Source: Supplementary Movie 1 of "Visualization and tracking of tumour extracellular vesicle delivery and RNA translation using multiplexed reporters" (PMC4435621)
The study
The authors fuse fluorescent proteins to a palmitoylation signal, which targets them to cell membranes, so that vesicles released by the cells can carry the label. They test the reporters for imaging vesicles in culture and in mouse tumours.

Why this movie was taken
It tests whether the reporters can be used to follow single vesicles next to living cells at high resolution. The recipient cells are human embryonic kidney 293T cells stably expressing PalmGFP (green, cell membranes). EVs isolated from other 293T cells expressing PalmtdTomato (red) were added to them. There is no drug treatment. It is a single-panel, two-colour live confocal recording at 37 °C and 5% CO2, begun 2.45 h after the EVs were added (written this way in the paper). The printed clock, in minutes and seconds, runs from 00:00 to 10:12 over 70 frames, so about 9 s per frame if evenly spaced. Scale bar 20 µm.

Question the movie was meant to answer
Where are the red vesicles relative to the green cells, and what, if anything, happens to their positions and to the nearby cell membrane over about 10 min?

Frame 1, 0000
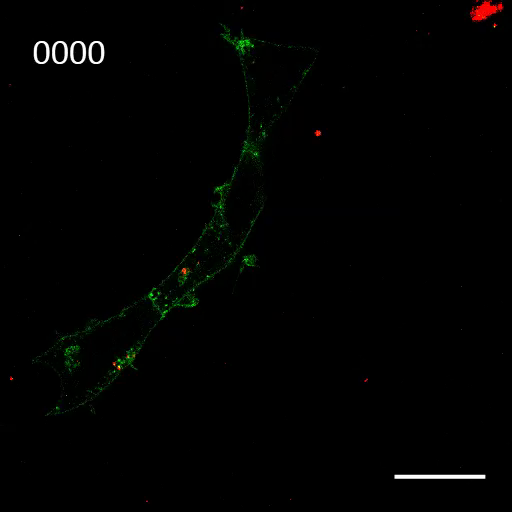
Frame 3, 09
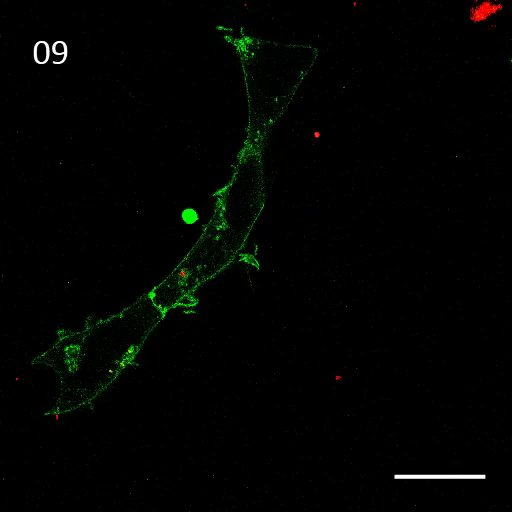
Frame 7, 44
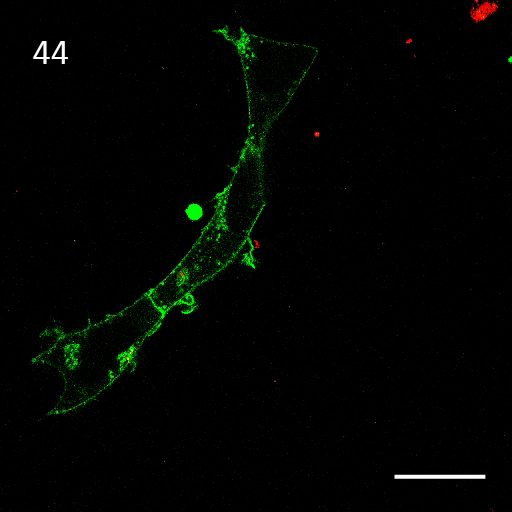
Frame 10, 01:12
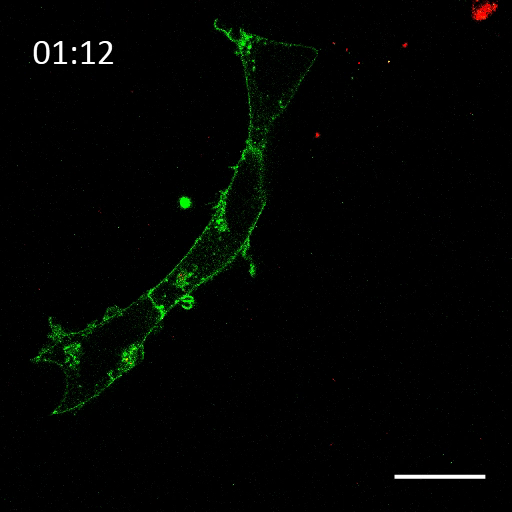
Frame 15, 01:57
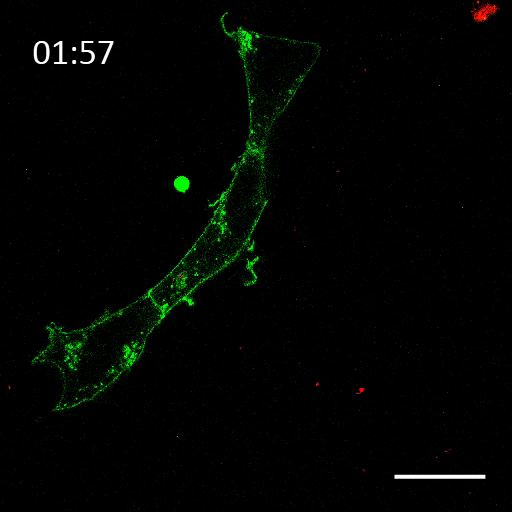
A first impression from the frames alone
One long-lived outside EV creeps toward the cell junction, in a different direction from the drifting PalmGFP body. Seen: an EV spot fades and returns near one site, shifting only about 3 µm cellward over the first 7 min. It then moves several micrometres closer between about 07:12 and 09:18, with a larger step near 07:30-07:48 and a pause before creeping on. The outside aggregate stays put, so stage drift is unlikely. The round PalmGFP body moves up and left while this EV moves down and left, so one uniform flow does not explain both. Known from other work: EVs can travel along filopodia or retraction fibres toward cells. Inference: an unseen thread too dim for this section may hold or pull it. Free diffusion would be expected to carry it away, and identity across the gaps is not proven.

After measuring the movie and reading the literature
One outside vesicle stays held, then moves cellward
One red vesicle, roughly 9 µm outside the cells, stays nearly fixed for minutes, then shifts about 5 µm toward them, slips 1.5 µm back and moves in again before leaving view, as if loosely held by something the microscope does not show.

What this movie cannot tell comes first: no z-stack, tracer beads or actin inhibition exist, so the cause of the motion is untested, and it concerns one vesicle in one movie.

Most red vesicles drift through the optical section in one or two frames. This one is detected in 55 of the first 64 frames. It is very probably one object: a random site has a red spot nearby in only 1.3% of frames, and three of the ten tracks lasting five frames or more, out of 569, are pieces of its path.

The reader's description holds, with corrections. The early 3 µm shift brings no net approach to the nearest cell edge (8.5 µm at frame 1, 8.6 at frame 50) and includes a 2.2 µm hop at frames 25-27. The approach is 5.3 µm in about a minute, frames 50-57. A 1.5 µm outward slip follows, then another inward move. The vesicle is lost after frame 64, still about 4-5 µm out; contact is not shown. The aggregate is not quite still, but neither it nor the cells make the late move, and the green body's steps are uncorrelated.

It is not freely diffusing: apparent diffusion is about 0.009 µm²/s, some 75-fold or more below the calculated value for free particles up to 1 µm. Its light disappears and recovers while the aggregate mainly fades, so I infer that it moves in z on a raised or compliant support. No thread lies in the imaged plane during frames 47-64, where one of 2 grey levels would have been found. The short early hop is less well covered, and a weak early streak is stronger in red than green. Haze beyond the cell edge leaves room for membrane outside the section.

Active pulling is possible, not shown. Cellward bias gives P = 0.004 under random directions but 0.02-0.05 under sign flips, all after viewing. Of seven other tracks of five frames or more, three end nearer the cells and four farther, so I claim nothing for EVs in general. Loose attachment to matrix or debris is about as likely.

The nearest papers I opened describe viruses carried along protrusions and large EVs that stop, go and reverse on neurites at speeds bracketing this one. What remains new is only the absence of a visible track. The source does not discuss this vesicle, though Figure 3c shows a matching red spot in the corner of several panels. This is real, single and fairly ordinary.

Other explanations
1) Loose attachment to glass, matrix or debris, with slips and random wandering (about 40%). FOR: (355,76) is still over f47-60 and (10,385) moves only 1.2 µm in f12-27; other tracks have no common direction; sign-flip P 0.02-0.05; reversal. AGAINST: those two do not travel 5 µm; this one seems to move in z.
2) In-plane filopodium or retraction fibre. FOR: 0.086 µm/s (about 5 µm/min) is at the top of quoted actin flow, 1-5 µm/min, but above the virus mean of 2.2. AGAINST: narrow-ray test in f47-64 (17 frames) gives 0.23, below the control 95th percentile of 0.35, while a drawn thread of 2 grey levels gives 1.45 (visible filopodia about 73-88). Caveats: f25-27 (3 frames) is insensitive below about 4 grey levels. In f1-14 there is an excess at 115° (0.68; control 99th percentile 0.41), roughly along the later path, but red is stronger there (1.09), so it looks like red spill or another EV rather than a PalmGFP thread. The unsubtracted ray means also exceed controls (0.81 and 1.16), as a broad haze in f47-64. A brief or out-of-section thread is not excluded.
3) Stage drift (under 3% for the late move; about 1 µm possible early).
4) Several EVs visiting (about 5%): chance occupancy 1.3%.
5) Flow (about 10%). AGAINST: no step correlation with the green body, dwells. Flow at another height is untested.

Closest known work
PMC2518865 (opened), nearest in behaviour: HPV-16 particles on HeLa filopodia and retraction fibres. Same: confined, slow-drift and directed modes, pauses, cellward transport. Differs: virus, visible protrusions, 2.2±0.8 µm/min, actin drugs tested; back-slip not described in passages read.
PMC8275823 (opened), nearest for EVs: large astrocyte EVs on neurites. Same: stop-and-go, back-and-forth, 0.011-0.412 µm/s, which brackets 0.086. Differs: visible neurite, EV placed by optical manipulation, neurons.
PMC5084269, "Exosomes surf on filopodia" (attempted, not in open collection; title from a reference list): probably the closest, untested.
PMC11903687 (passages opened): single sEV uptake at the membrane; no off-cell relocation in passages read.
PMC4435621 (source, opened): large tethered EVs in tumours, which stay.
LEFT AS NEW: only that one EV did this with no visible membrane touching it.

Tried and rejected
Five drift references: the late move survives. Occupancy and linking: several visiting EVs unlikely. Mean PalmGFP maps, line profiles, ray search and narrow-ray search with injected threads: no in-plane thread in f47-64; f25-27 inconclusive; early 115° excess is stronger in red. Comparator tracks: no shared cellward trend. Two green-body trackers mis-picked and were discarded; the third follows it. Arrival or uptake not seen: after f64 it is lost and single specks in f66 and f67 cannot be assigned.

